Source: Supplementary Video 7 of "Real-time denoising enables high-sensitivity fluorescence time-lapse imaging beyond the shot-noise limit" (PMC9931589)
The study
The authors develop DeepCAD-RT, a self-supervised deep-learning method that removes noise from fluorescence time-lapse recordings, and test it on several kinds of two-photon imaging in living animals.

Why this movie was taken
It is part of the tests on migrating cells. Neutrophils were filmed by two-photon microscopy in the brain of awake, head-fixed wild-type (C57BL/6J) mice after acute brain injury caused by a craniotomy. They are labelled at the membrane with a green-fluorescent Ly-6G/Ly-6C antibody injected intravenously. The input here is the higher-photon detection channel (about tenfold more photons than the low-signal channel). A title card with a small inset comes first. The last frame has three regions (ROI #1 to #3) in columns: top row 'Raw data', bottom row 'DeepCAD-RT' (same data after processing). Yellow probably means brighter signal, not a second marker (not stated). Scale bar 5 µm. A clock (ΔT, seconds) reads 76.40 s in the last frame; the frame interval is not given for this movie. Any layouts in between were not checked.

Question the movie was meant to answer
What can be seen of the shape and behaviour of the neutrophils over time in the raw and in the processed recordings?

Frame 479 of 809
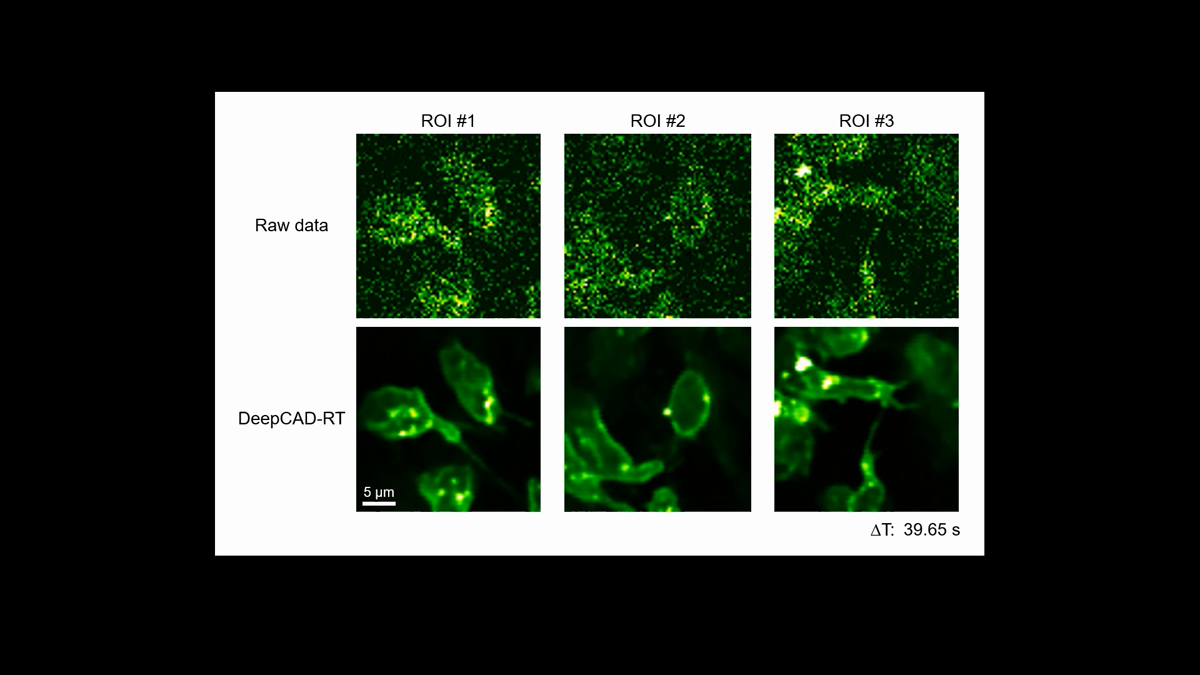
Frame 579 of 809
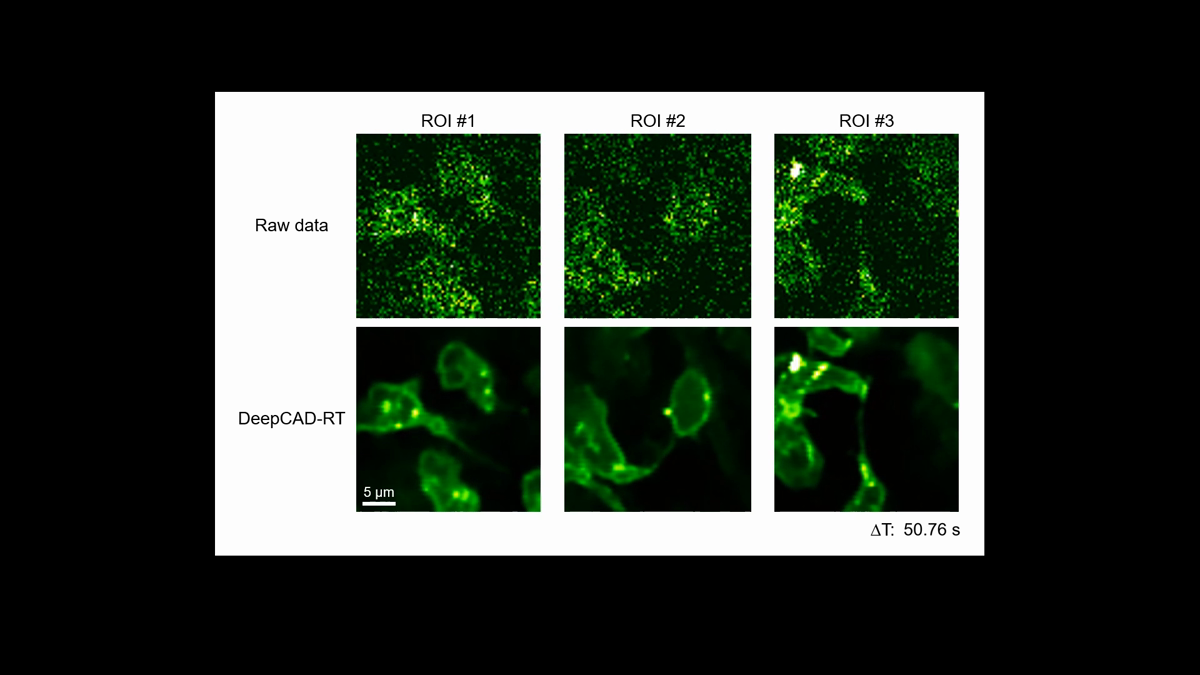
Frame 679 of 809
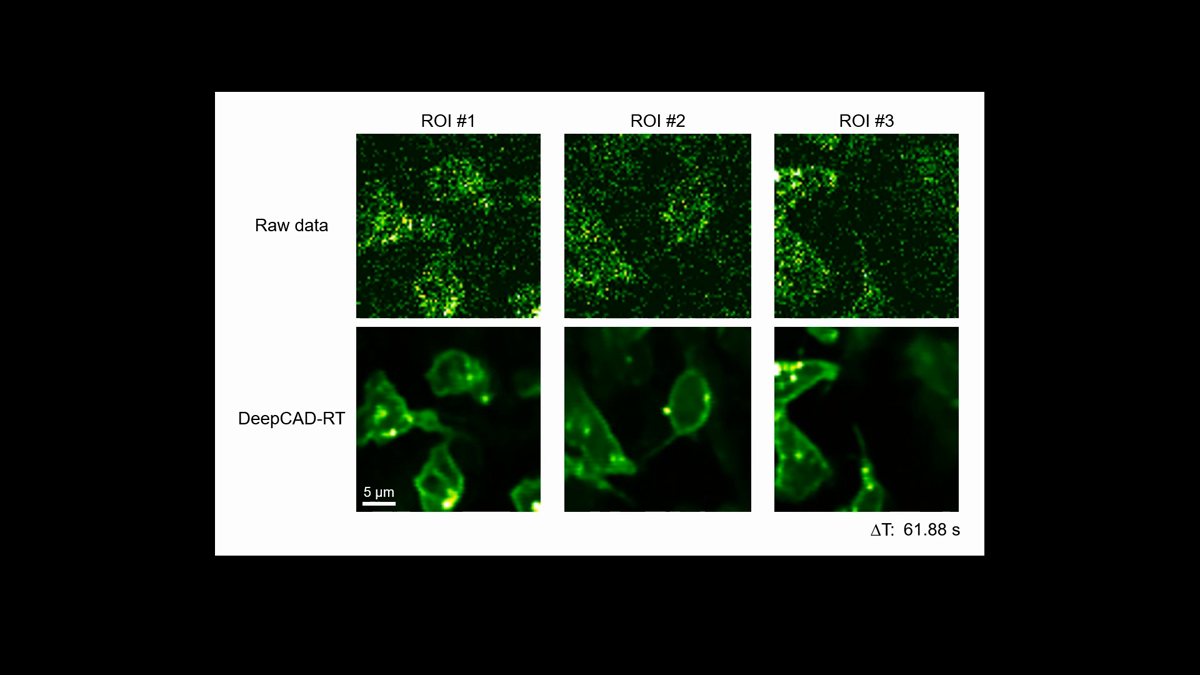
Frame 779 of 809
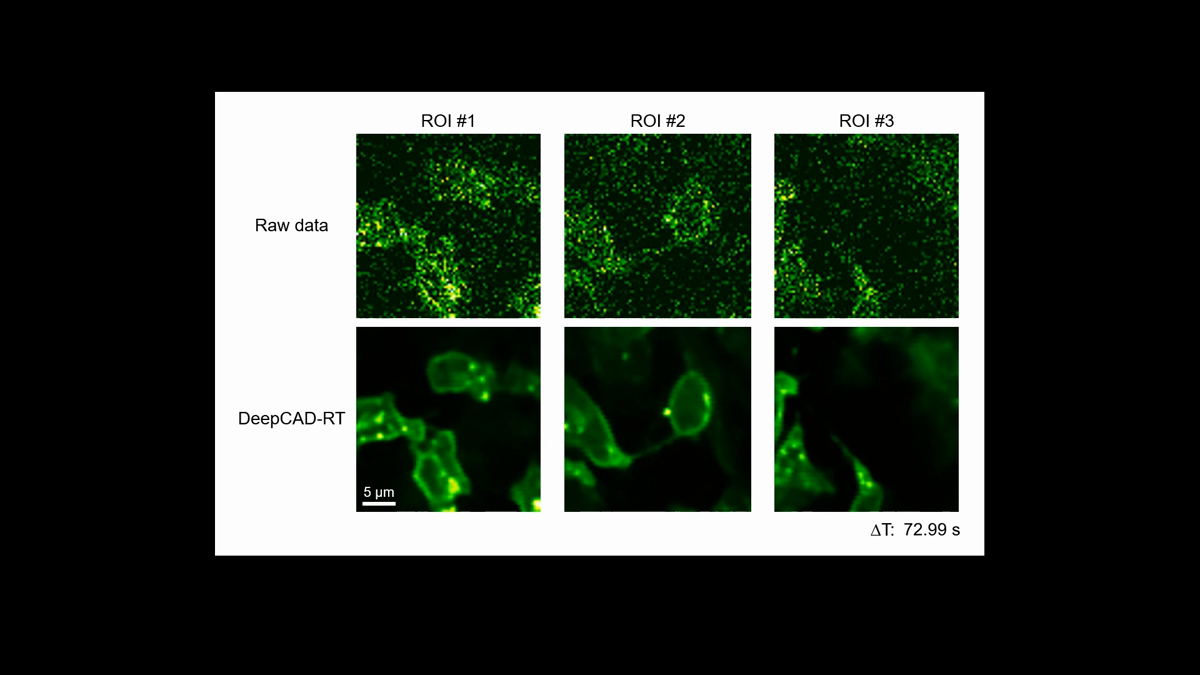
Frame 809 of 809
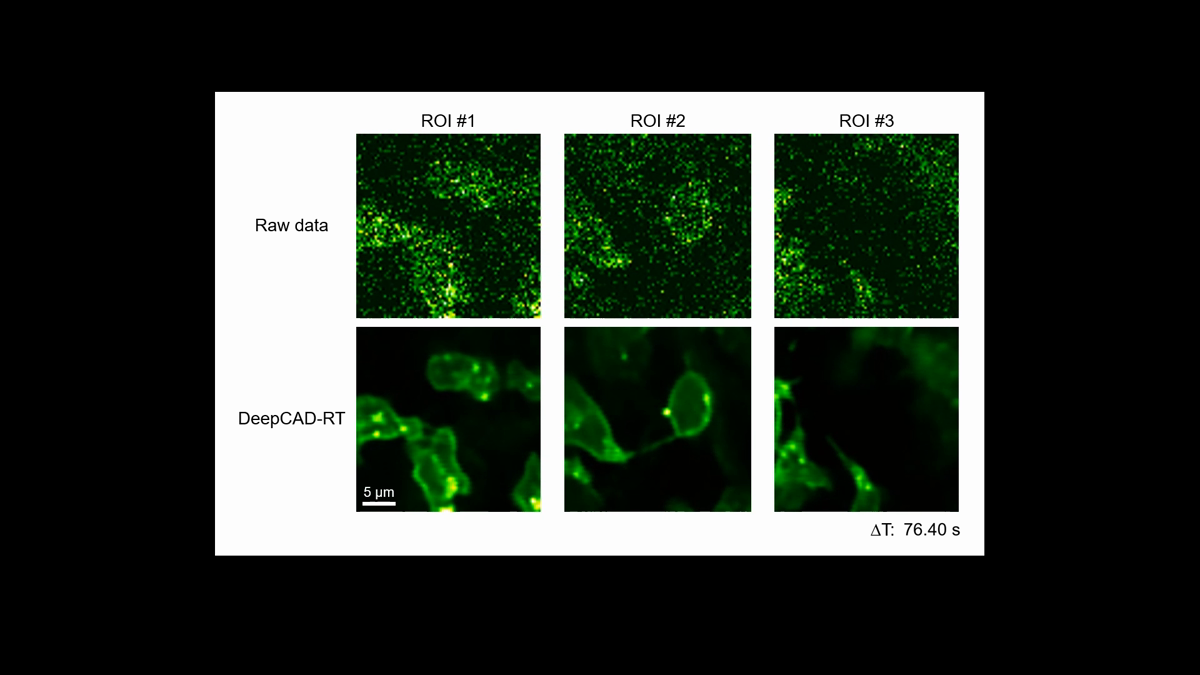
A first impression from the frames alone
An intercellular thread snaps along its length and the longer piece stays extended instead of recoiling. Seen: the upper cell's withdrawal stretches the thread. It parts in its upper third between 54.6 and 55.0 s, leaving a short stub on one cell and a spike of about 8 µm on the other. The spike leans over but is still there at 76.4 s, while the stub is drawn in over several seconds. Raw photons vanish from the gap at the same time. Known: a pure membrane tube under tension normally retracts quickly once released. Inference: the longer piece may contain actin or another stiff core, may be held by the substrate or matrix, or may carry little tension. The different fates of the two pieces suggest the strand was not mechanically uniform, or that its ends belonged to different cells. An intact strand with a middle segment out of focus remains possible.

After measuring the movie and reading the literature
A neutrophil tail briefly links to a neighbour
In one event, a neutrophil's thin tail looked joined to a neighbouring cell for about five seconds and then came apart; because the tail already stood there at about the same length beforehand, its failure to shrink away afterwards needs no stiff core to explain it.

No z-stack, two-colour label or actin marker exists for this event, and it was seen once, so contact, ownership and mechanics are inferred.

The parting itself is real. In region 3 two neutrophils look joined by a thin strand at about 50-54 s, and a gap is open by 54.4-54.8 s. Raw photons agree: signal in the gap zone falls from 19.2 [12.9, 25.8] above background to 0.0 [-4.5, 4.7], while the spike below keeps its signal.

The puzzle was why the longer piece does not recoil. Looking earlier removes most of it. The lower cell carries a tapering spike from about 18 s, visible in averaged raw data. At 28-48 s a dark gap of roughly 2 µm usually separates its tip from the upper arm, and at 41.7-47 s raw signal there is at background, -0.5 [-3.7, 2.9]. The spike measures 5.8-5.9 µm at 41-47.5 s and 5.6-6.4 µm after parting. It stays extended because that was about its length before.

During the link the arm withdraws and a short segment appears between it and the spike. Parting is near the earlier dark position. The motion-corrected tip draws back about 0.9 µm in about 1.3 s, creeps back 0.2-0.35 µm, then holds. So a small recoil exists, and a two-sided strand separating near its contact explains both pieces without a stiff core.

Some measurements go against this. At 35-40 s the gap-zone signal was ambiguous, 4.2 [-1.5, 10.1], so contact may have begun earlier. The tip lay lower in the frame after parting, though the neck moved down too. At the strictest threshold the spike was shorter late on, 3.9 µm. The field jumps about 0.9 µm at 53.25 s and the gap opens as it relaxes; a jolt may have detached the tip or shifted focus. A blurred neighbour regaining its brightness, and the lower cell regaining its position, while the gap persists speak against focus alone. Axial resolution is 3.5 µm in one plane.

Fig. 3f shows this strand connected, as a retraction fibre; I found no description of its parting. The nearest paper opened, PMC11994454, reports fibre breakage behind a migrating neutrophil in mouse liver; PMC8230032 reviews two-sided tethers and slow retraction. Two other neutrophil movies could not test repetition. Two cells in region 1 carry similar tails by eye. This is most likely one ordinary detachment.

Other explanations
(a) One continuous strand truly snapped, with the longer piece held by actin, matrix or low tension: about 15%. For: a visible link, a stub opposite, possible earlier contact at 35-40 s. Against: a spike of similar length before the link and raw background in the gap at 41.7-47 s. No actin marker.
(b) Strand always continuous, middle segment out of focus before and after: about 11%. For: single plane, field jump just before the gap. Against: a blurred neighbouring cell rose from 29.8 to 33.2 and was back at 29.0 by frame 619 while the gap stayed, and the lower cell returned to its pre-jump position by 55 s. This supports a restored plane but does not prove it.
(c) Overlap in projection without contact: about 3%. Against: the stub, and the small tip recoil.
(d) Denoiser artefact: under 1%; the raw counts agree.

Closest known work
Nearest: PMC11994454 (opened), intravital imaging of mouse liver showing retraction fibre breakage and retractosome formation behind a migrating neutrophil, and fibre breakage between immune cells in spleen. Same: fibre parting in a living mouse. Differs: volumetric, other organs, beads left behind. What is left as new: only the brain setting and a brief tip link with a stub on the other cell, n = 1.
PMC8230032 (opened): review of neutrophil tethers; they can break anywhere between anchor and neck, two in-series tethers can be drawn between separating cells, long detached tethers do not retract quickly, actin in them is undemonstrated. Differs: flow or micropipette.
PMC4928115 (opened): slings keep 81% of the tether's length after it detaches. Differs: flow chamber.
PMC10431918 (opened): uropod detachment in extravasating neutrophils; no fibre parting in the passages read.
PMC9551289 (opened): nanotubes break when HEK cells separate faster than about 0.5 µm/min.

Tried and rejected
First ridge trace crashed, replaced in a check. Single-threshold lengths in a check were noisy during the field jump, so three thresholds were used and a motion-corrected tip. Explaining the gap by focus alone was tried and is disfavoured, not excluded. Sub-second timing from raw single frames was not attempted; photons are too few. First crop missed the strand. A check failed, rerun as a check.

